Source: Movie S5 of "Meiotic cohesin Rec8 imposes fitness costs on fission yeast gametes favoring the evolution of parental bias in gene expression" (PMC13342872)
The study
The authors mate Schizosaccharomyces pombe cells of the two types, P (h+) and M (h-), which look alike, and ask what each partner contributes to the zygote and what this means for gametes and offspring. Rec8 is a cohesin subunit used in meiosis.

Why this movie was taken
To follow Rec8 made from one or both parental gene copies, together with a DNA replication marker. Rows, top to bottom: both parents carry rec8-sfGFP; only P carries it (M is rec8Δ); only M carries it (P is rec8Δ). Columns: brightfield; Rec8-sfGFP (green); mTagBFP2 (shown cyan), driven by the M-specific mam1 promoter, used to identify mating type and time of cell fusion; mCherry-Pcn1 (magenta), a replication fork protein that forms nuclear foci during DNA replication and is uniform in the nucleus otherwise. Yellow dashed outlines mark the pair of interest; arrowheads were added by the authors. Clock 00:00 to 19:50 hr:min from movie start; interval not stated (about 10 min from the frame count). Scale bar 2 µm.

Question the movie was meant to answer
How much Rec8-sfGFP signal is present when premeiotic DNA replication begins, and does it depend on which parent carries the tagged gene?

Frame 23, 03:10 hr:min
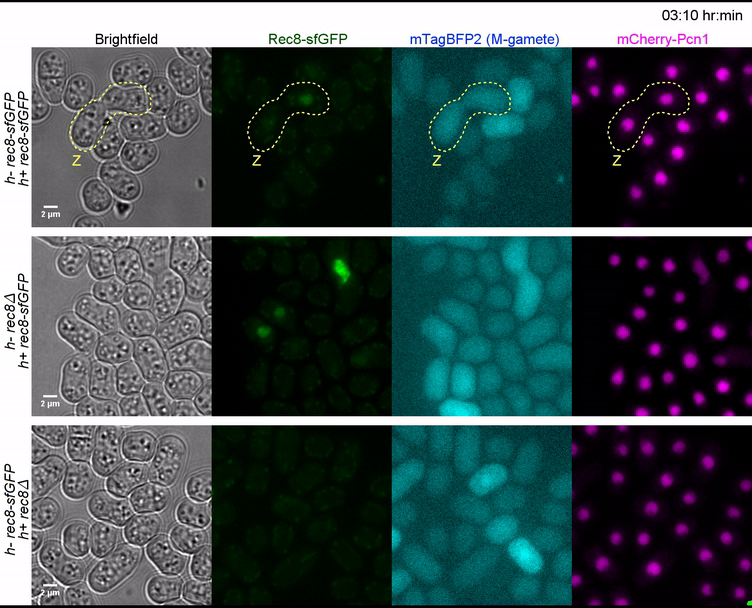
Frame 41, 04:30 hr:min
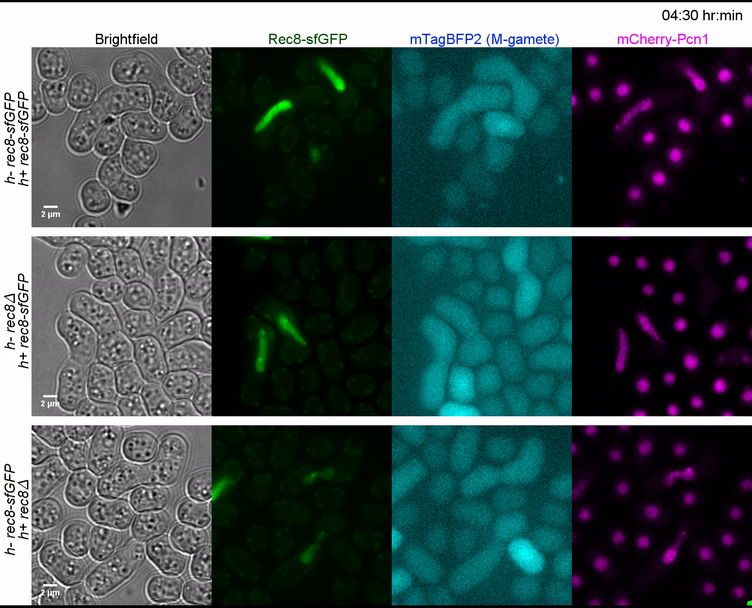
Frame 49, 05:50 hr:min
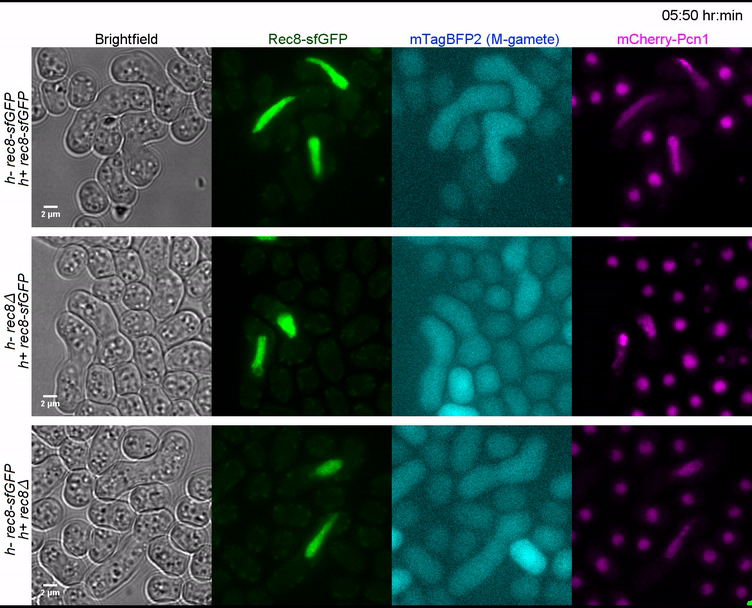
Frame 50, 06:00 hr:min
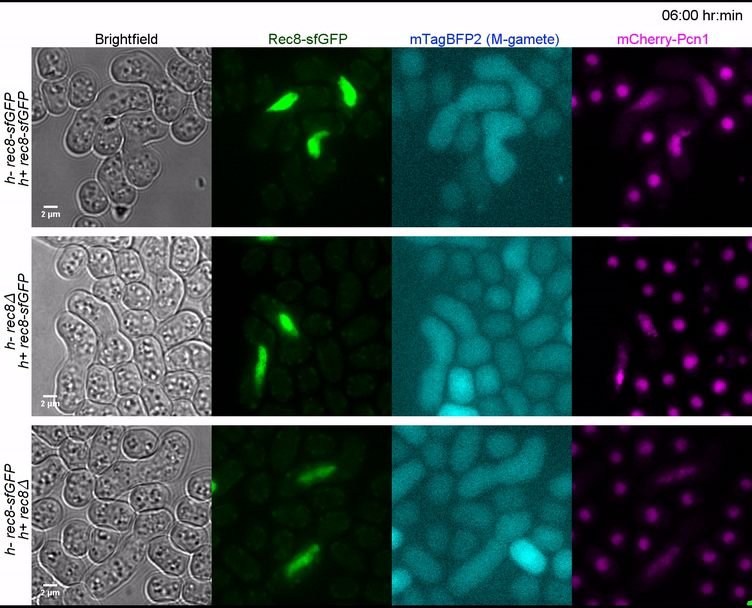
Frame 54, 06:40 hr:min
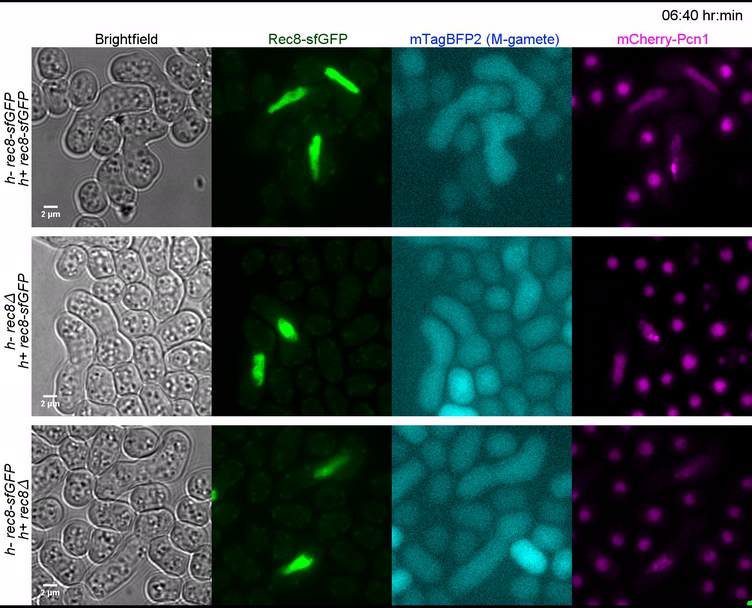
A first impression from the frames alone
The P gamete loads Rec8 into its own nucleus before fusion is detectable, although both parents carry the gene. Seen: in the marked top pair the P nucleus gains Rec8 at about 02:40-03:00, and mTagBFP2 fills both cells only at 03:10. The same order recurs in later top-row pairs (Rec8 from about 04:10, 09:20 and 11:20, each before the reporter evens out). The M nucleus labels later and more weakly. Inference: rec8 output is mating-type biased before fusion, so look-alike gametes are provisioned unequally for meiosis. Repetition within the two-copy cross matters most, because a deletion cannot explain it. A small early pore that passes an activator before visible mTagBFP2 is the main alternative.

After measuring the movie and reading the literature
P partner makes Rec8 first, before fusion
In all five two-copy mating pairs counted in this movie, the P partner's nucleus gained the meiotic cohesin Rec8 about half an hour before the two cells visibly joined and ahead of the M partner; this is real, and it is the main published result of the source paper.

The first reader saw that, when both parents carry tagged rec8, the P nucleus lights up before the cells visibly fuse. This holds in 5 of 5 top-row pairs, one more than the reader listed. I tracked nuclei on mCherry-Pcn1, dropped the frames held as pauses, and compared nuclear Rec8 with the blue fusion reporter. In the marked pair, P climbs from 15-16 display units at 02:20 to 51 at 03:00 while blue in P stays at 86-91; blue then jumps to 122 at 03:10. P leads mixing by about 30-40 min in all five. In the fifth, the M nucleus lies at the panel edge and was judged by eye.

Two tests guard this. The same onset rule flags only members of mating pairs and none of 38 other nuclei. Blue in P does not rise before fusion in 3 of 3 cells tested, although a leak under about 15% of the fusion step would be missed.

The one-copy rows are built-in controls. In 2 of 2 P-only pairs, M stays dark until after fusion. In the one usable M-only pair, P stays dark until after fusion. The prefusion signal is therefore made in the cell that shows it.

One measurement narrows the claim. M also starts about 10 min before fusion in 3 of 5 two-copy pairs. This is a bias in timing and amount, not P alone.

The cause is not tested in this movie. The paper's evidence for pheromone control is earlier rec8 transcription and Rep1 in P, and reversal when two M-pheromone genes are removed; I saw the reversal in Movie S2. The early-pore rival is met mainly by P cells that express Rec8 without fusing. Unfusable fus1-delta pairs raise rec8 mRNA, but that RNA is pooled from both partners.

The finding is the headline of the source paper: Rec8 appears 29 +/- 9 min earlier in P, with M at about a third, plotted in Fig. 1C-D and shown for this very experiment in Fig. 2C. My numbers are compatible. An older microarray study reported pheromone induction of rep1 and recombination genes in haploids but judged both types alike.

Verdict: real and correctly interpreted, fully reported already, no independent novelty.

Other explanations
1. Early small pore passing an activator before visible BFP mixing (about 2%). For: a leak below about 15% of the fusion step cannot be excluded in this movie. Against: Rec8-positive P cells that do not fuse (S10; Fig. 3A; S6B-C). Mated fus1-delta pairs, which cannot fuse, raise rec8 mRNA strongly (Fig. S1F, roughly 10 to 160 TPM by eye), but that RNA is pooled and does not separate P from M.
2. Deletion or copy-number effect (<1%). Against: 5 of 5 pairs with both copies tagged.
3. BFP burden or bleed-through hiding Rec8 in M (<1%). Against: colour-swapped NLS-mCherry crosses still give Rec8 mainly in P (Fig. S6B-C); the bottom-row M shows Rec8 before fusion.
4. Noise, autofluorescence, focus or repeated frames (<1%). Against: 0 of 38 other nuclei flagged by the same rule; pauses removed.

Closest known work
Nearest: PMC13342872 (source paper, opened). Same finding, quantified on more pairs, with mechanism and consequence. Nothing is left as new.
PMC1693924 (opened, passages): pheromone induces rep1 and recombination genes in haploids (rep1 24.0 and 10.0 in the two listed columns; I did not see the column headings). Microarray on separate cell types, judged very similar; the passages I read show no P-first Rec8 imaging.
PMC7815208 (opened, passages): Pi and Mi combine after fusion to induce mei3; zygotic, not prefusion Rec8.
PMC8061692 (search result only, not opened): atlas of meiotic protein dynamics.

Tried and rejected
A check seeded wrong nuclei for the top P and mis-sized the bottom row; redone in a check. In a check the automatic onset for pair 3 was wrong (M before P, baseline taken during the rise); a check repeats it with an earlier baseline and P is first. In a check and a check the pair 5 M trace jumps onto the P nucleus; unusable, replaced by eye. The second bottom-row pair was seeded with P and M swapped and is not used. In a check the border rule excluded the pair 2 P nucleus from the all-nuclei control. A check was a mistyped tool name. Not run: numerical tracking in the other movies. Not possible here: a fus1-delta Rec8 movie, since none is listed.

